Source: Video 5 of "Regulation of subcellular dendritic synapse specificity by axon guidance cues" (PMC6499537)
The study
The authors use two neurons of the Drosophila larval ventral nerve cord, the dbd sensory neuron and the A08a interneuron, to ask what determines which part of a neuron's dendrite receives a given input. They combine anatomy with calcium imaging in isolated nervous systems.

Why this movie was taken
It belongs to a check of the drug tetrodotoxin (TTX, a sodium channel blocker), made before using it in connectivity tests. It shows an isolated CNS from a lacZ control larva (third instar, about 72 h after hatching) in saline with 3 µM TTX. A08a neurons express the calcium sensor GCaMP6m (shown in grey, brighter when calcium rises). The larva was not fed all-trans retinal, the cofactor of the light-gated channel carried by dbd. The view is of A08a axon terminals, anterior to the left, in a single panel; confocal, 488 nm excitation. Stated acquisition is 2 frames per second over 5 min, shown at 2x speed; the file has only about 120 distinct frames, so the span shown is uncertain. No clock or scale bar is visible.

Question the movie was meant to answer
How does the A08a calcium signal behave over time in TTX, without deliberate stimulation?

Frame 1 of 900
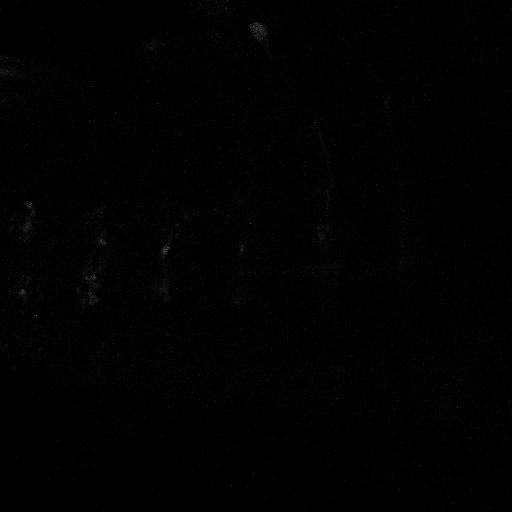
A08a is an interneuron repeated segment by segment along the larval nerve cord, and its dendrites receive input from dbd, a proprioceptor that senses body stretch. Normally, sufficient excitatory input makes A08a fire. The spikes travel down the axon and open voltage-gated calcium channels at the terminals, where GCaMP6m brightens. Isolated larval nerve cords are known to generate spontaneous motor rhythms that sweep across segments (PMC4637366), and A08a shows wave-like activity during locomotion (PMC9728994), so without drug its terminals could light up unprompted.

TTX should remove the sodium spikes that carry this traffic, both in A08a and in the neurons driving it. It does not directly block calcium channels or transmitter receptors, so local, spike-independent signals remain possible. Without retinal, dbd's light-gated channel should be largely non-functional, so the imaging light should not drive dbd. The test is whether A08a calcium still fluctuates.

At this moment, A08a calcium appears low. The terminals form faint, patchy clusters in successive segments, clearest at one end of the row (the first cluster below), and a cell body with a thin neurite is dimly visible laterally. That end is stated to be anterior, but the cord narrows and its segments shorten toward it, so it is probably the posterior end. No segment stands out as strongly active; the weaker signal at the far end may reflect focal depth or sensor expression. This fits resting calcium, but one frame cannot separate TTX silencing from a pause between events.

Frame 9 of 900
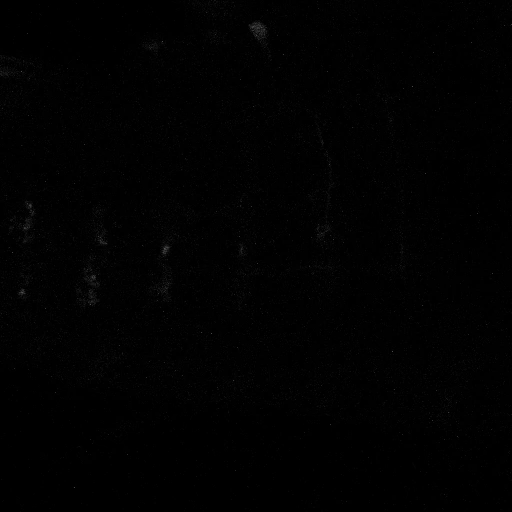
A08a calcium stays at its resting level in every visible segment. The brightest terminal clusters keep the same shape and brightness, and the lateral cell body and its neurite show no rise beyond noise, so neither the output nor the soma shows a calcium event. The small differences within clusters are grain-sized and do not spread along an axon or to the next segment, as photon noise would look at such low signal.

This frame is probably only the next distinct sample, a fraction of a second to a few seconds later. GCaMP6m signals usually outlast a burst of spikes by around a second, so a strong burst just before this sample would probably have left the terminals brighter. The steadiness fits TTX silencing, but the interval is far too short to rule out a pause between spontaneous events, and single spikes or small subthreshold signals could be missed.

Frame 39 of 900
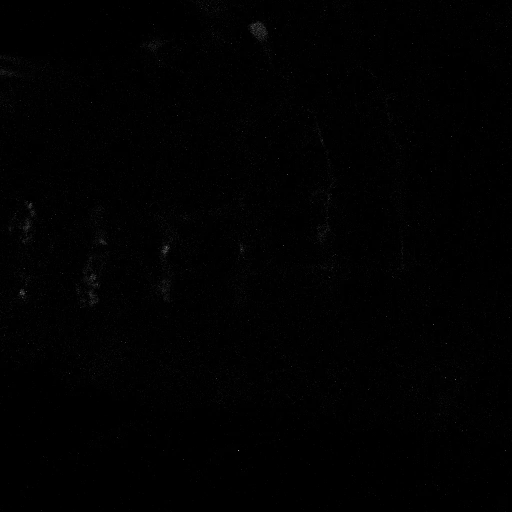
A08a stays quiet: no terminal cluster, neurite or cell body shows a calcium rise that persists from one sample to the next. The brighter segments hold level together, with no brightening passing from segment to segment as a motor wave would produce, and slight flicker within clusters reverses at once, as noise would.

The steady level also adds something about the baseline. Had the terminals been recovering from an earlier burst, GCaMP6m would probably have dimmed over this stretch (about 2 to 10 s, depending on the true frame rate); it does not, so this looks like rest rather than the tail of an event. The brightest spots stay in the same places, so they probably mark thicker, sensor-rich boutons rather than active release sites.

This fits loss of sodium spikes under TTX, but spontaneous waves in isolated cords can be many seconds apart, so a pause remains possible.

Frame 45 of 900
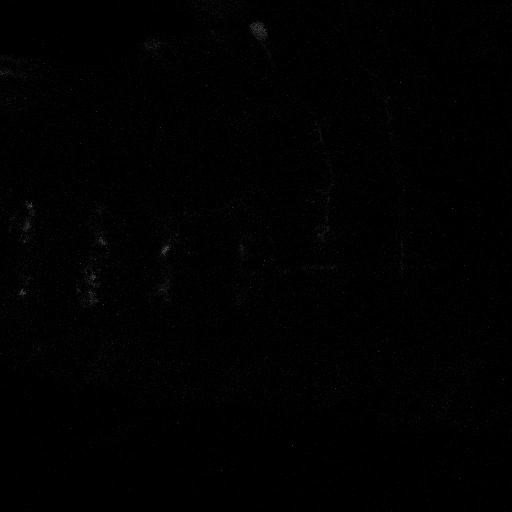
A08a remains at rest: the brighter terminal clusters hold their calcium level, and neither the cell body nor its neurite brightens. A short process running along the cord's long axis between the dimmer segments is slightly easier to see, but it was already faintly present. With no matching rise in the neighbouring terminals, this is better explained by lower noise in this image than by calcium entering the process.

Only about one new sample separates these frames, probably half a second to two seconds, so this adds little to the case for TTX silencing. It does bear on the spike-independent signals that TTX would spare. Local calcium entry at a single bouton could brighten one spot while its neighbours stayed dim, yet the same spots dominate each cluster and none rises clearly above the flicker. Small local events could still be hidden at this signal level.

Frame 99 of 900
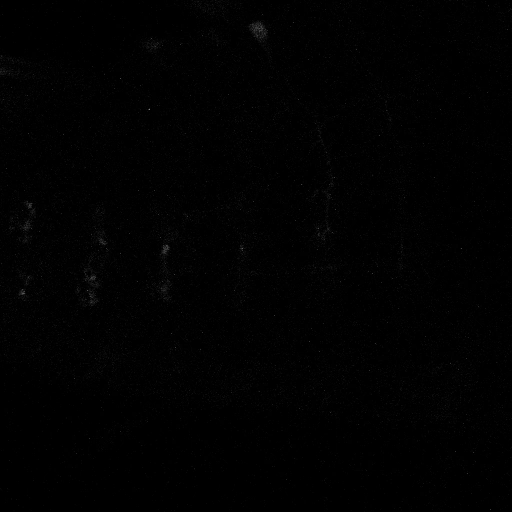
A08a stays at resting calcium for another run of about seven distinct samples, perhaps 4 to 18 s. No terminal cluster brightens and then decays, and no rise passes between segments. In the third cluster the bright spot looks slightly more compact and the lower part is about a tenth brighter in this last sample, but a similar single-sample change a few samples earlier reversed at once, and the cell body does not follow, so noise or a tiny focal shift explains this better than calcium entry. The longitudinal process fades in and out between samples, which supports the earlier reading that it was not filling with calcium.

The terminals as a whole do not creep upward either, so the neurons do not seem to be slowly loading with calcium, as damaged or steadily depolarised cells might. Steady light on a working channel could depolarise dbd's terminals directly and release transmitter even without spikes. A08a's quiet therefore fits both missing retinal and TTX silencing, and this recording alone cannot separate them from a long pause.

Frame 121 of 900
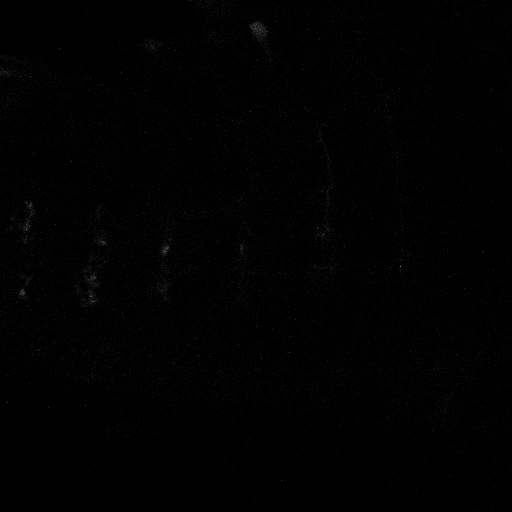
A08a calcium remains at rest, with no terminal cluster rising and decaying and no activity passing between segments. The lower part of the third cluster is a little fainter and more diffuse than before, but it varies from sample to sample while the brighter spot in the same cluster holds. Noise or a slight focal shift therefore explains this better than calcium leaving those boutons. The neurites beyond the fourth cluster vary in visibility without a matching rise in their terminals.

The quiet now spans about 16 distinct samples, perhaps 8 to 40 s. In the study's drug-free control (Video 4), sampled the same way, successive A08a events peak about 19 to 32 samples apart, so a pause between waves is not yet excluded.

At other synapses, single vesicles are still released in TTX. If this happens onto A08a dendrites, each event would probably depolarise the cell too little to open calcium channels at these distant terminals, so quiet terminals do not mean that all synaptic input has stopped.

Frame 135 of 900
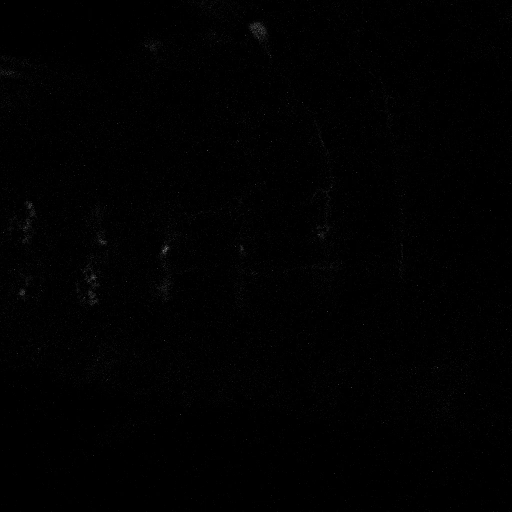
A08a remains at resting calcium over about two more samples, probably 1 to 5 s, with no terminal rising and decaying and no activity passing between segments. The lower boutons of the first cluster look very slightly fainter, while the rest of that cluster, the second cluster, the third cluster's bright spot and the cell body hold. No rise came first, so this is not recovery from a burst, and a change this small is within the flicker already seen. The lower part of the third cluster is still present, which supports reading its earlier faintness as noise rather than calcium leaving those boutons.

The quiet also has a limit as evidence. GCaMP6m is only dimly fluorescent at resting calcium, so inhibition of an already silent A08a would probably leave little or no visible dip. The terminals can therefore show that strong excitation is absent, as expected under TTX, but not whether weak inhibitory or excitatory input persists upstream.

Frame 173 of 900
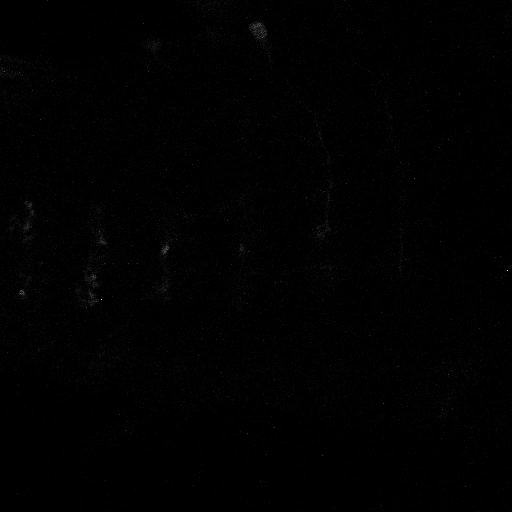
A08a remains at resting calcium over about five more samples, perhaps 2 to 12 s. The terminal clusters hold their level in every segment, and the cell body and neurite show no sustained rise. A bright speck beside the second cluster appears in one sample only and is about one pixel wide, so it is detector noise rather than calcium entering a bouton. The lower part of the third cluster again varies by no more than its usual flicker.

The quiet now covers about 23 samples, roughly 12 to 58 s. A08a is known to show wave-like activity during locomotion (PMC9728994), and in the study's drug-free control (Video 4) its terminals rise and fall in sequence about every 19 to 32 samples. This silence is therefore about as long as one control cycle, which makes TTX silencing more likely without settling it. Isolating the CNS removes the body-wall stretch that normally excites dbd, but that control was isolated too, so loss of stretch alone should not silence A08a.

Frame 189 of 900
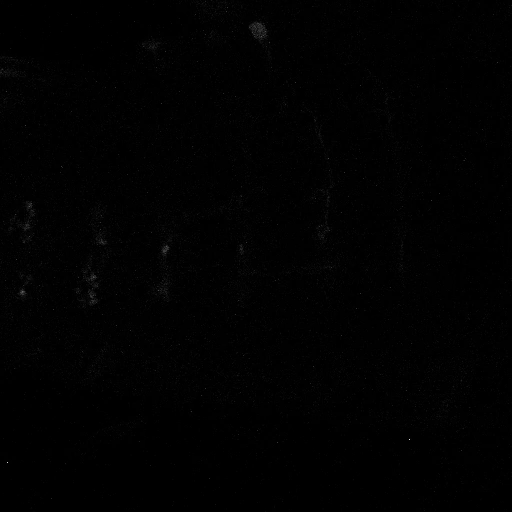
A08a stays at resting calcium over about two more samples, probably 1 to 5 s, and no terminal cluster, neurite or cell body shows a sustained rise. The boutons in the lower part of the second cluster look slightly more distinct, but the cluster as a whole is no brighter and its neighbours do not follow. Noise or a small focal shift therefore explains this better than calcium entry. The speck beside this cluster has gone, as expected for noise, and the longitudinal process is easier to see again without any rise in the terminals around it.

A level this steady probably reflects a balance, in which pumps and exchangers remove calcium as fast as it leaks in. TTX does not directly block that machinery, so removing spikes should leave the resting level roughly intact, as seen here. The same balance would hold in an undrugged but idle A08a, so the ambiguity about TTX remains.

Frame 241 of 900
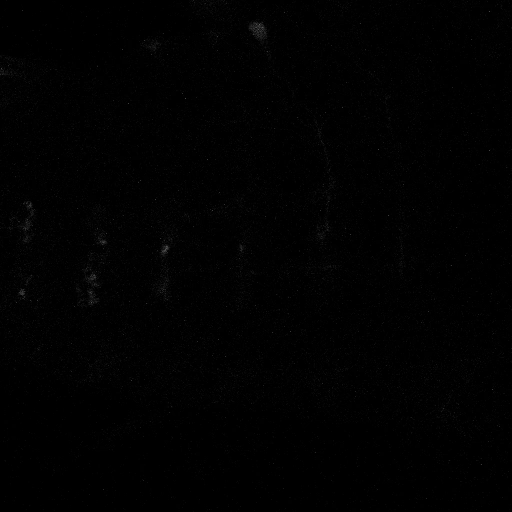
A08a remains at resting calcium over about seven more samples, perhaps 3 to 17 s. Terminal clusters in different segments show no rise-and-decay or passing activity, and the cell body stays level. The first two clusters and the longitudinal process look slightly fainter now, but similar dips have come and gone between samples, so this is not a calcium fall.

The quiet spans roughly 32 samples, about 16 to 80 s, and now bears on a second possible source of activity. Some neurons generate slow, calcium-channel-driven oscillations or plateaus that survive TTX. In A08a, a strong one would probably brighten terminals for several samples, yet none does, so there is no sign that the cell is rhythmically active on its own under these conditions.

The movie has not yet shown these terminals responding to anything. Steady fluorescence therefore fits TTX silencing, but cannot by itself show that the neurons were active before the drug or could still respond to direct depolarisation.

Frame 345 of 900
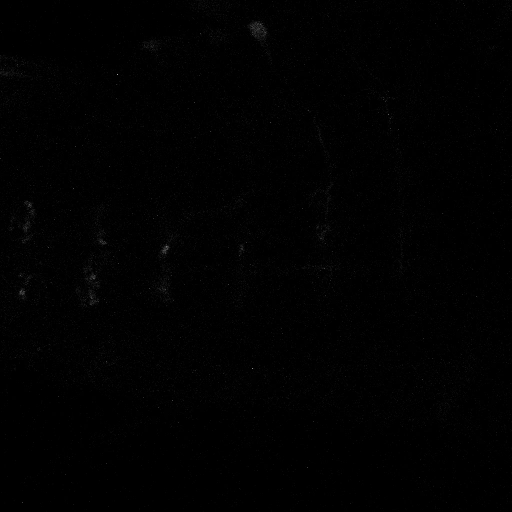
A08a remains at resting calcium over about 14 more samples, perhaps 7 to 35 s, with no rise-and-decay in any terminal cluster and no sustained change in the cell body. The longitudinal process, slightly faint before, is visible again and the first two clusters stay within their usual flicker, without any burst, which supports reading the earlier dip as noise.

The quiet now spans about 46 samples, roughly 23 to 115 s. A brief event in one segment could fall between samples if sampling was slow. A motor wave would be harder to miss: in isolated cords it takes seconds to travel and recruits segments one after another (PMC4637366), and A08a terminals in the study's drug-free control (Video 4) follow such a rhythm, with no more than about 32 samples between peaks. The silence here already exceeds that longest gap. A pause is therefore becoming unlikely, and loss of spike-driven input and output under TTX more likely, although the comparison is with a different larva.

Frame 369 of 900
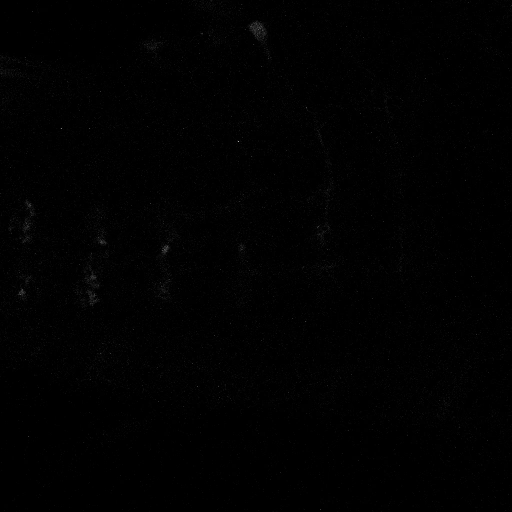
A08a stays at resting calcium over about three more samples, perhaps 1.5 to 8 s. The terminal clusters keep their brightness and internal pattern in every visible segment, and the neurites near the far end of the row, slightly fainter now, vary only within their usual flicker.

The quiet terminals and the quiet cell body do not carry equal weight. In many insect neurons, the cell body hangs off the main neurite by a thin process and takes little part in spiking, so its calcium often changes less than that of the terminals. The study's drug-free control (Video 4) shows this: its terminals swing strongly while a visible cell body barely follows. The steady cell body here mainly argues against strong, cell-wide depolarisation. The terminals, where spikes would normally open calcium channels, are the better test of output, and they show none. This fits spikes no longer reaching them under TTX, but absence of drive would look the same.

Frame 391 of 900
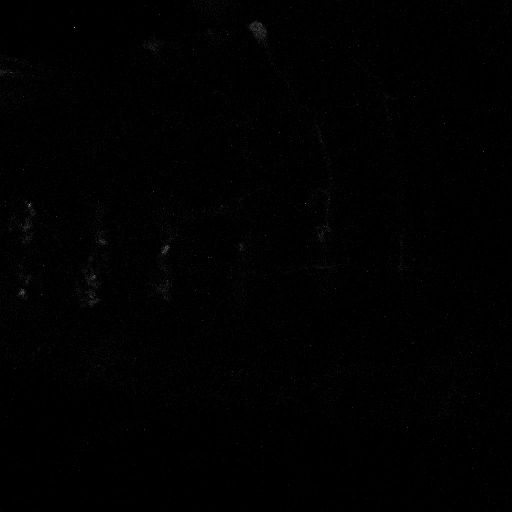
A08a stays at resting calcium over about three more samples, perhaps 1.5 to 8 s, with no terminal cluster rising and decaying in any segment. The longitudinal process and the neurite leaving the cell body are a little easier to trace, but the terminals and cell body do not brighten with them, so this is the same flicker in visibility as before rather than calcium entering those processes.

The neurite, where it can be followed from the cell body toward the neuropil, looks thin and has no obvious swellings, and the cell body keeps its outline. Injured neurons often bead or swell and take up calcium. The lack of such signs, at this low signal, makes gross damage a less likely cause of the silence, though it does not show that the cell can still fire. The quiet now covers about 52 samples, roughly 26 to 130 s, and still fits block of spikes by TTX.

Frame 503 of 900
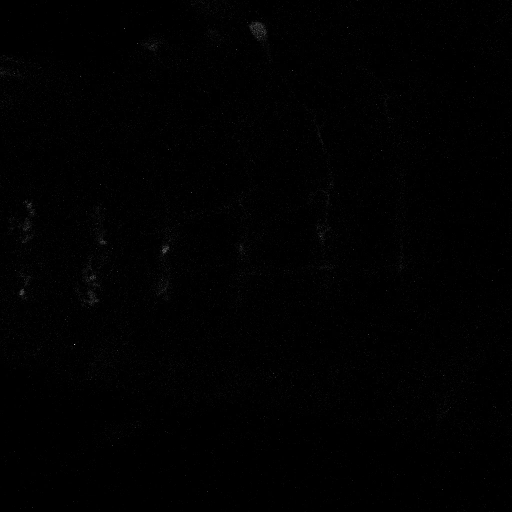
A08a stays at resting calcium over about 15 more samples, perhaps 7 to 37 s, with no terminal cluster rising and decaying and no activity passing between segments. The upper spot of the first cluster is slightly dimmer than before, but it varied both ways in between, and the third cluster's bright spot and the cell body hold. Some parts have shifted slowly since the start: the first cluster's lower boutons are about a fifth brighter and the third cluster's lower part about a tenth dimmer. These shifts oppose each other, and a bright structure outside the terminals at the cord's edge dims too, so slow movement or tilt of the tissue explains them better than calcium.

The quiet has lasted about 67 samples, roughly 33 to 168 s, without any sign of a changing block. Insect sodium channels are generally blocked by nanomolar TTX, so 3 µM should silence nearly all of them once it crosses the glial sheath around the cord. If the drug were still seeping in, some residual events might have appeared early and then faded; none did. If block were partial, occasional bursts should probably break through. Their absence fits a block that was already complete when recording began, though a cord inactive from the outset would look the same.

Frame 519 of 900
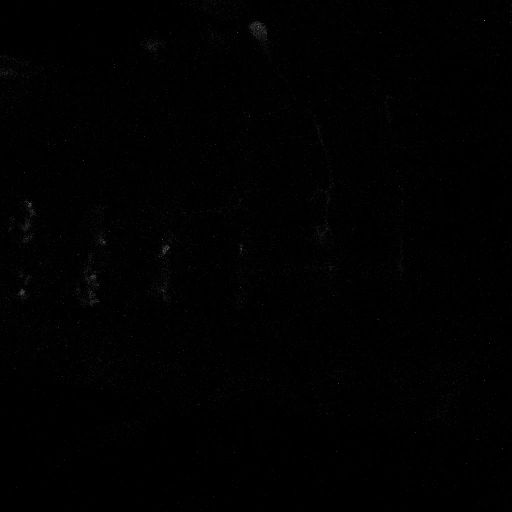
A08a stays at resting calcium over about two more samples, probably 1 to 5 s, with no sustained rise in any terminal cluster. The upper boutons of the first cluster are about a quarter brighter in this one sample, partly from isolated bright pixels, while the cluster's lower boutons, the neighbouring segments and the cell body stay level. With no spread and no earlier build-up, noise is the likelier reading, though a brief local calcium event cannot be excluded. The small spot in the fourth segment looks slightly sharper, and the longitudinal process stays faint without any fall in the terminals around it.

TTX should also silence spiking inhibitory neurons, so any spike-driven inhibition onto A08a would be lost along with excitation. If that inhibition had been holding back a strong intrinsic drive, its loss might have let A08a depolarise enough to open calcium channels even without sodium spikes. The terminals give no sustained sign of this, so A08a probably rests well below that threshold when network input is removed. As before, an idle cord would look the same.

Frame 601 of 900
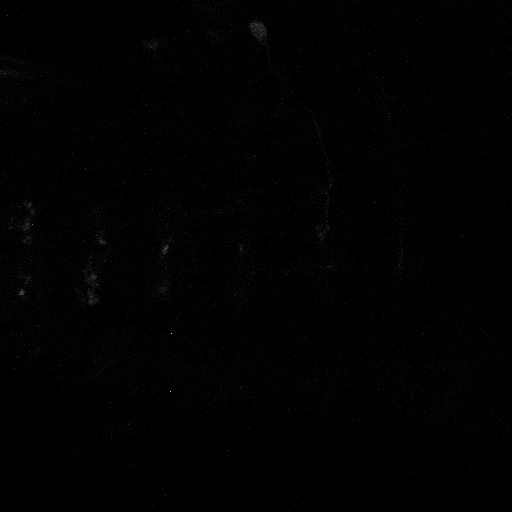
A08a stays at resting calcium over about 11 more samples, perhaps 5 to 27 s, with no terminal cluster rising and decaying and no activity passing between segments. The neurite is now easier to follow from the cell body toward the neuropil, but neither the cell body nor the terminals brighten with it. The lower part of the third cluster is more diffuse again, within its usual flicker.

The quiet now covers about 80 samples, roughly 40 to 200 s. The sensor has not faded noticeably under the laser, so a late burst should still be as visible as an early one.

This quiet baseline is useful for a connectivity test: if dbd were driven in TTX, a calcium rise in A08a would not have to be picked out from spontaneous bursts. However, without spikes, dendritic depolarisation would spread only passively and weaken on the way, so these terminals could under-report direct input. As before, an idle cord would look the same.

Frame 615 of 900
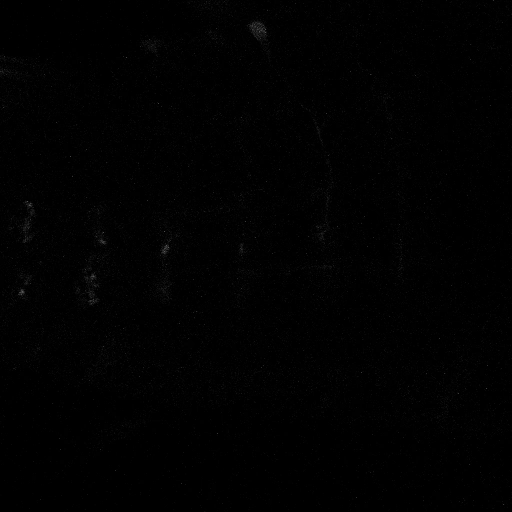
A08a stays at resting calcium over about two more samples, probably 1 to 5 s, with no terminal cluster rising and decaying in any segment. The first stretch of the neurite looks slightly fainter, but the cell body, the first cluster, the third cluster's bright spot and the fourth segment's small spot hold, so this is within the usual flicker rather than a fall in calcium.

TTX would also spare calcium release from internal stores, which in other neurons can raise calcium in the cell body or neurites for seconds without any spikes. A large release would probably brighten the cell body or spread along the neurite over several samples, and neither has been seen. The steady signal therefore gives no sign of strong store release, though small local events could be hidden. It still fits spike block, or a cord that was already idle.

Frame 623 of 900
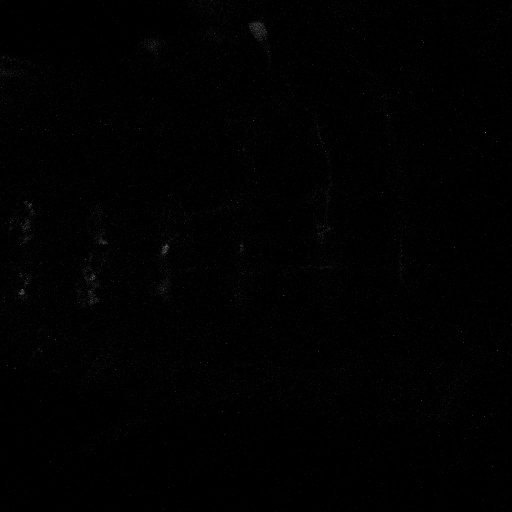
A08a stays at resting calcium over about one more sample, probably half a second to two seconds, with no terminal cluster showing a clear rise. The cell body holds its usual level. The lower part of the third cluster looks a little more compact and the upper part of the first cluster a little fainter and more broken up, but both stay within their usual flicker.

These small changes are not shared between segments. TTX spares gap junctions, so if A08a neurons or their partners were electrically coupled (not shown here), a slow depolarisation could still pass between them and raise several segments together. There is no sign of such a common rise, though coupling too weak to open calcium channels would go unseen. The interval adds little to the choice between spike block and an idle cord.

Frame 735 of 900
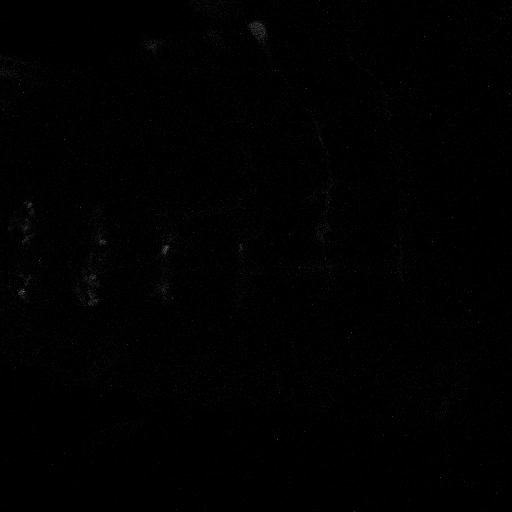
A08a stays at resting calcium over about 15 more samples, perhaps 7 to 37 s, with no terminal cluster rising and decaying and no activity passing between segments. The neurite becomes traceable from the cell body to the neuropil again, and a fine branch near its end is a little clearer, but neither the terminals nor the cell body brightens with them. The lower parts of the second and third clusters vary only within their usual flicker.

The quiet now covers about 98 samples, roughly 49 to 245 s. The same boutons stay in view: the tissue creeps only slightly, enough to brighten or dim some parts gradually but far too little to hide a response. In the study's drug-free control (Video 4), A08a terminals pass through about four events in this many samples, making a chance pause unlikely here. That control also shows that A08a does join the spontaneous rhythm. What remains is spike block by TTX, or a cord that was inactive from the start. Recording the same cord before the drug would help separate these.

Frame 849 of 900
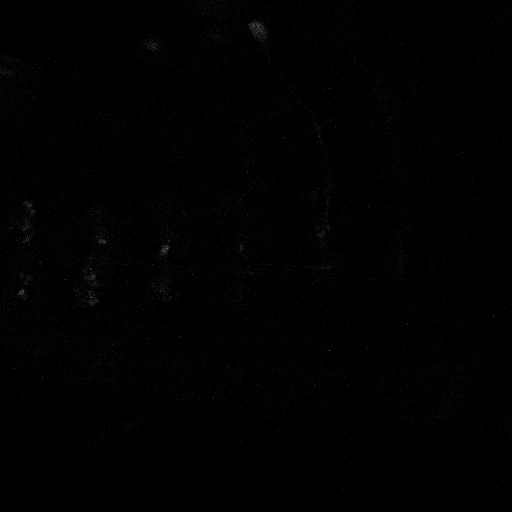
A08a stays at resting calcium over about 15 more samples, perhaps 7 to 38 s, with no terminal cluster rising and decaying and no activity passing between segments. The boutons of the first two clusters look slightly fainter and softer now, but they varied in the same way at intermediate times and no rise came first. Noise explains this better than a fall in calcium, and bleaching is unlikely because the cell body and the third cluster's bright spot have not dimmed.

The quiet now covers about 113 samples, roughly 57 to 283 s, nearly the whole movie. Neurons deprived of spikes can raise their excitability, but in other preparations this usually takes hours, so A08a probably had no time to compensate for the block. The movie's answer is a flat baseline without visible spontaneous events. Spike block by TTX is the likely cause, since A08a terminals are rhythmically active in the study's drug-free control (Video 4), but that is another larva, and only recording this cord before the drug could show that TTX removed activity here.

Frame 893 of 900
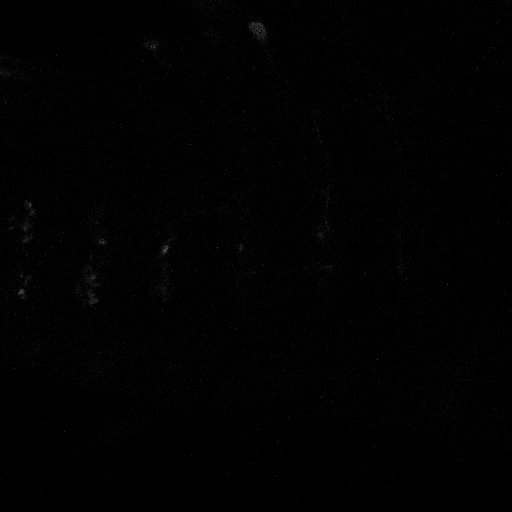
A08a ends the movie as it began, at resting calcium. Over about six more samples, perhaps 3 to 15 s, no terminal cluster rises and decays and nothing passes between segments. The third cluster's bright spot looks slightly stronger in a single sample, but its neighbours and the cell body do not follow, so this is flicker. The boutons of the first two clusters are distinct again, which supports reading their earlier softness as noise.

The quiet covers nearly 120 samples, about 1 min if the stated acquisition rate holds. In the same number of samples, the drug-free control (Video 4) shows about five events. For a connectivity test, TTX should do more than quieten A08a: it should stop spiking neurons from relaying dbd's signal. Light-driven depolarisation of dbd terminals could still release transmitter directly, so a response would favour a direct synapse, although a non-spiking relay could still contribute. This movie supplies the flat baseline for that test, most simply explained by spike block, but by itself does not prove that the drug caused the quiet.

